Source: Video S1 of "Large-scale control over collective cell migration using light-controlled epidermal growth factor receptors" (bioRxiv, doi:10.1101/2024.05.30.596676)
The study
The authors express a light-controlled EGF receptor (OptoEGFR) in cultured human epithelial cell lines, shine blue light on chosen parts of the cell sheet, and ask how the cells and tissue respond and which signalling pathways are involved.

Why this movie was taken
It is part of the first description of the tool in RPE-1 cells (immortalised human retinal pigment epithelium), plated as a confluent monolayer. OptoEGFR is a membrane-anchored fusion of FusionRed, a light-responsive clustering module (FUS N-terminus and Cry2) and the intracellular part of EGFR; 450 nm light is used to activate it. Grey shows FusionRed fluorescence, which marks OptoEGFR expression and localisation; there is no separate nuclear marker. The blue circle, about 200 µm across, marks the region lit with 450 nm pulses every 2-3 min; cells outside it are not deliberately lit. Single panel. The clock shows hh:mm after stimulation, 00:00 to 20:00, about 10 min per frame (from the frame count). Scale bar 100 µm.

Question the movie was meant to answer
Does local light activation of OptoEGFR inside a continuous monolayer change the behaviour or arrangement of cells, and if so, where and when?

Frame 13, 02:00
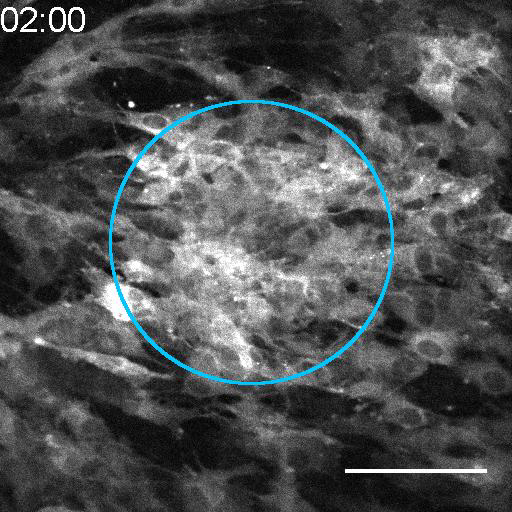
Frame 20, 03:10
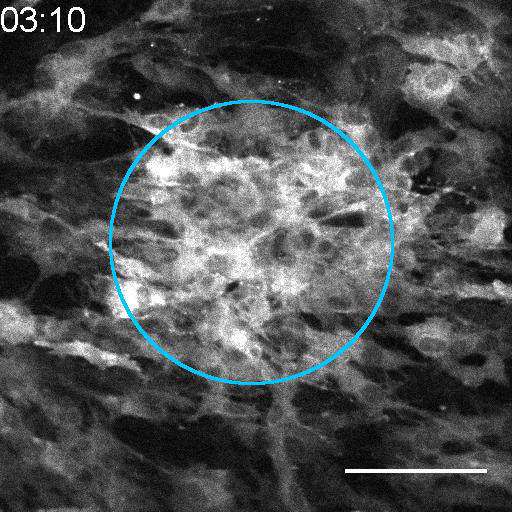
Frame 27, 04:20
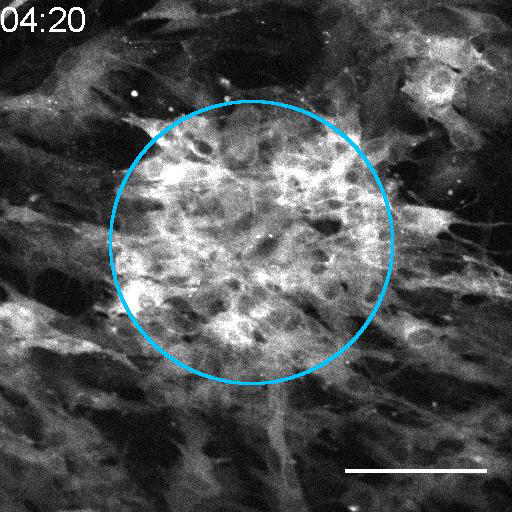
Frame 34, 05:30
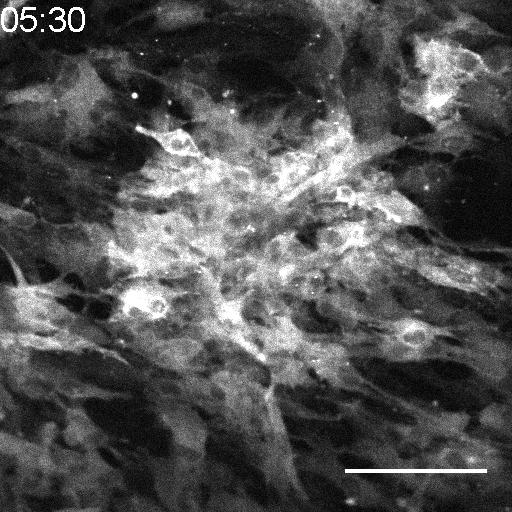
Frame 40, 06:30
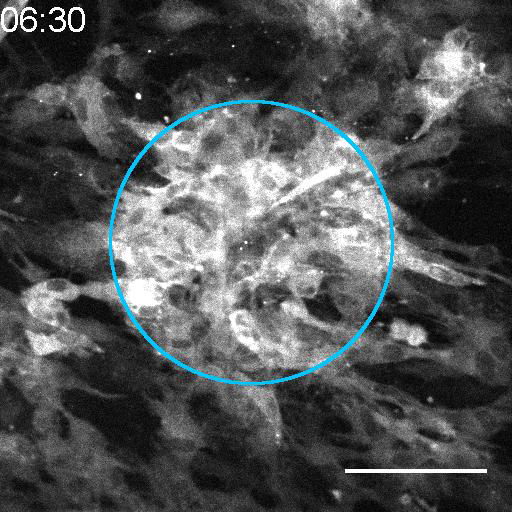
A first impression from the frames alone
Unlit cells are recruited into a lit patch inside an already continuous sheet and form a dense, patch-sized mass. Seen: unlit tissue moves inward from the first one to two hours. The patch becomes crowded and OptoEGFR-bright, and the outer sheet thins into radial strands with openings until 20:00. Established: EGF usually acts as a diffusible cue for outgrowth, scattering or proliferation, so gathering of neighbours that are not themselves lit is not the default expectation. Inference: activated cells transmit something outward (pull, guidance through contacts, or a short-range cue), turning a local receptor pattern into a tissue-scale density pattern. The movie has no unlit or kinase-inhibited control.

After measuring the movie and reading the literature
Neighbouring cells crowd into a lit patch
When a small disc inside a continuous sheet of human cells is lit to switch on an engineered growth-factor receptor, the tissue around it moves in at a few micrometres per hour and the disc fills up while its surroundings thin; this is the paper's own main result.

A patch of cells with a switched-on growth-factor receptor gathers the sheet around it. I confirm this in one movie and in 4 of 4 other movies with local lighting, and it is the source paper's central, already quantified claim.

Not tested here: the cause. No identified cells could be tracked, no receptor-free cells were mixed in, and cell density was not counted in this movie.

What is seen: tissue beyond the disc flows inward from the first two hours, at 3.5-4 µm/h on average over 20 h, while the disc's centre hardly flows. The flow is inward in 8 of 8 sectors, though uneven, so drift is not the reason. Between 77 and 89% of texture tracks move in, but few (5-17 per window) reach the inside within five hours. Signal in the disc rises 1.69-fold and falls to about 0.7 outside, while the field total stays within 9%: redistribution more than brightening. The disc was, however, brighter from the start.

Seven of nine lit sheets in Video S7 gather, including those with myosin, ADAM17, MEK, PKC or Akt inhibited. The two that do not have EGFR or PI3K inhibited; the unlit sheet does not either. Light-driven Ras/ERK signalling fails to draw cells, and in the paper light-driven FGF receptor empties the disc (Fig S1A). Measurements that fit less well: thinning outside is absent in S3 by brightness and in S7 occurs slightly in non-gathering sheets too; in S8 the flow is weak and not peaked at the edge.

The first reader's idea that lit cells transmit something outward is partly supported: unlit tissue does respond. The best reading is that a cell lying across the edge is lit on one side, crawls in, and its neighbour follows by contact or into the gap, to be lit in turn (Fig 5A). A large disc fills from its rim, as expected. Shed ligand and contraction are not required in RPE-1, yet their inhibitors roughly halve speed in MCF10A, with two points each (Fig S3B), so a contribution remains open. So does pulling against space filling.

The paper shows all this in Figs 1C, 2, 4, 5 and S1-S3. The nearest other work opened, on MDCK cells, relies on ligand-borne ERK waves (PMC8548211). A possible delay between near and far rings (8 of 8 sectors, one movie) is weak: the circle overlay may bias it, and Fig S2E shows a near-constant zone width. As a discovery this scores low.

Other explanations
(1) Brightness or clustering rise per cell without movement: about 2%. Against: flow in 8 of 8 sectors, near-constant total signal, no rise in 2 of 2 lit panels with EGFR or PI3K blocked, nuclear density in Fig 2G. A partial contribution is possible, and S3's total does rise. (2) Shed EGFR ligand attracting neighbours as the main cue: about 7%. For: TAPI-1 halves mean speed in MCF10A, n = 2. Against: the TAPI-1 RPE-1 panel still gathers, no effect across 300 µm. A contact-bound or non-ADAM17 cue is not excluded. (3) Actomyosin contraction of the lit patch as main motor: about 7%. For: Y27632 halves mean speed in MCF10A, n = 2. Against: N-blebbistatin panel 0.66 to 1.78. (4) Proliferation in the light: about 2%; onset within 2 h, serum-free medium. (5) Phototaxis, heat or drift: about 1%; blocked by gefitinib, inward in 8 of 8 sectors. (6) Random motion with trapping in the light: about 6%. Against: directed flow in unlit tissue; lit tissue elsewhere moves more, not less (Fig 3).

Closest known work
Source preprint 10.1101/2024.05.30.596676 (opened): the identical finding, measured with controls; nothing in the main observation is left as new. Nearest other paper opened: PMC8548211, Lin 2021 (passages): EGFR ligands relay ERK waves from leader to follower MCDK-type (MDCK) cells; same receptor family and neighbour coordination, but a free edge, a diffusible ligand/ERK relay and no light-drawn patch. PMC12377714, 2025 (opened, passages): front-biased Ras-Rab5-Rac1 loop in collectively migrating cells; same idea that a front-side bias sets direction, different trigger and geometry. PMC6110746 (not opened; abstract opening only): followers' forces select leader cells at a wound margin. Six searches, titles and abstracts only, found no other paper with light-driven gathering inside a monolayer. The source cites single-cell optogenetic PI3K guidance, not opened.

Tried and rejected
Counting cells in S3 from dark nuclear voids gave 105 to 126, but frame 1 detections include many noise points, so it neither supports nor refutes a density gain. Net motion towards four off-centre points was also negative (-1.3 to -2.2 µm/h); each lies across the disc from most starting points, so this is not a clean null. Clean nulls are the S7 unlit panel, S4 dark panel and S8 OptoSOS. S4's middle panel clock stops at 21:50, so its late values are not independent. S7's two uninhibited panels start from different baselines through tile shading, and the cobimetinib panel has cell death, so only changes in time were used. My first draft said the S7 count inconsistently; it is 7 of 9 lit panels. It also cited Fig S2E as showing the zone widening, which holds only for the larger discs.

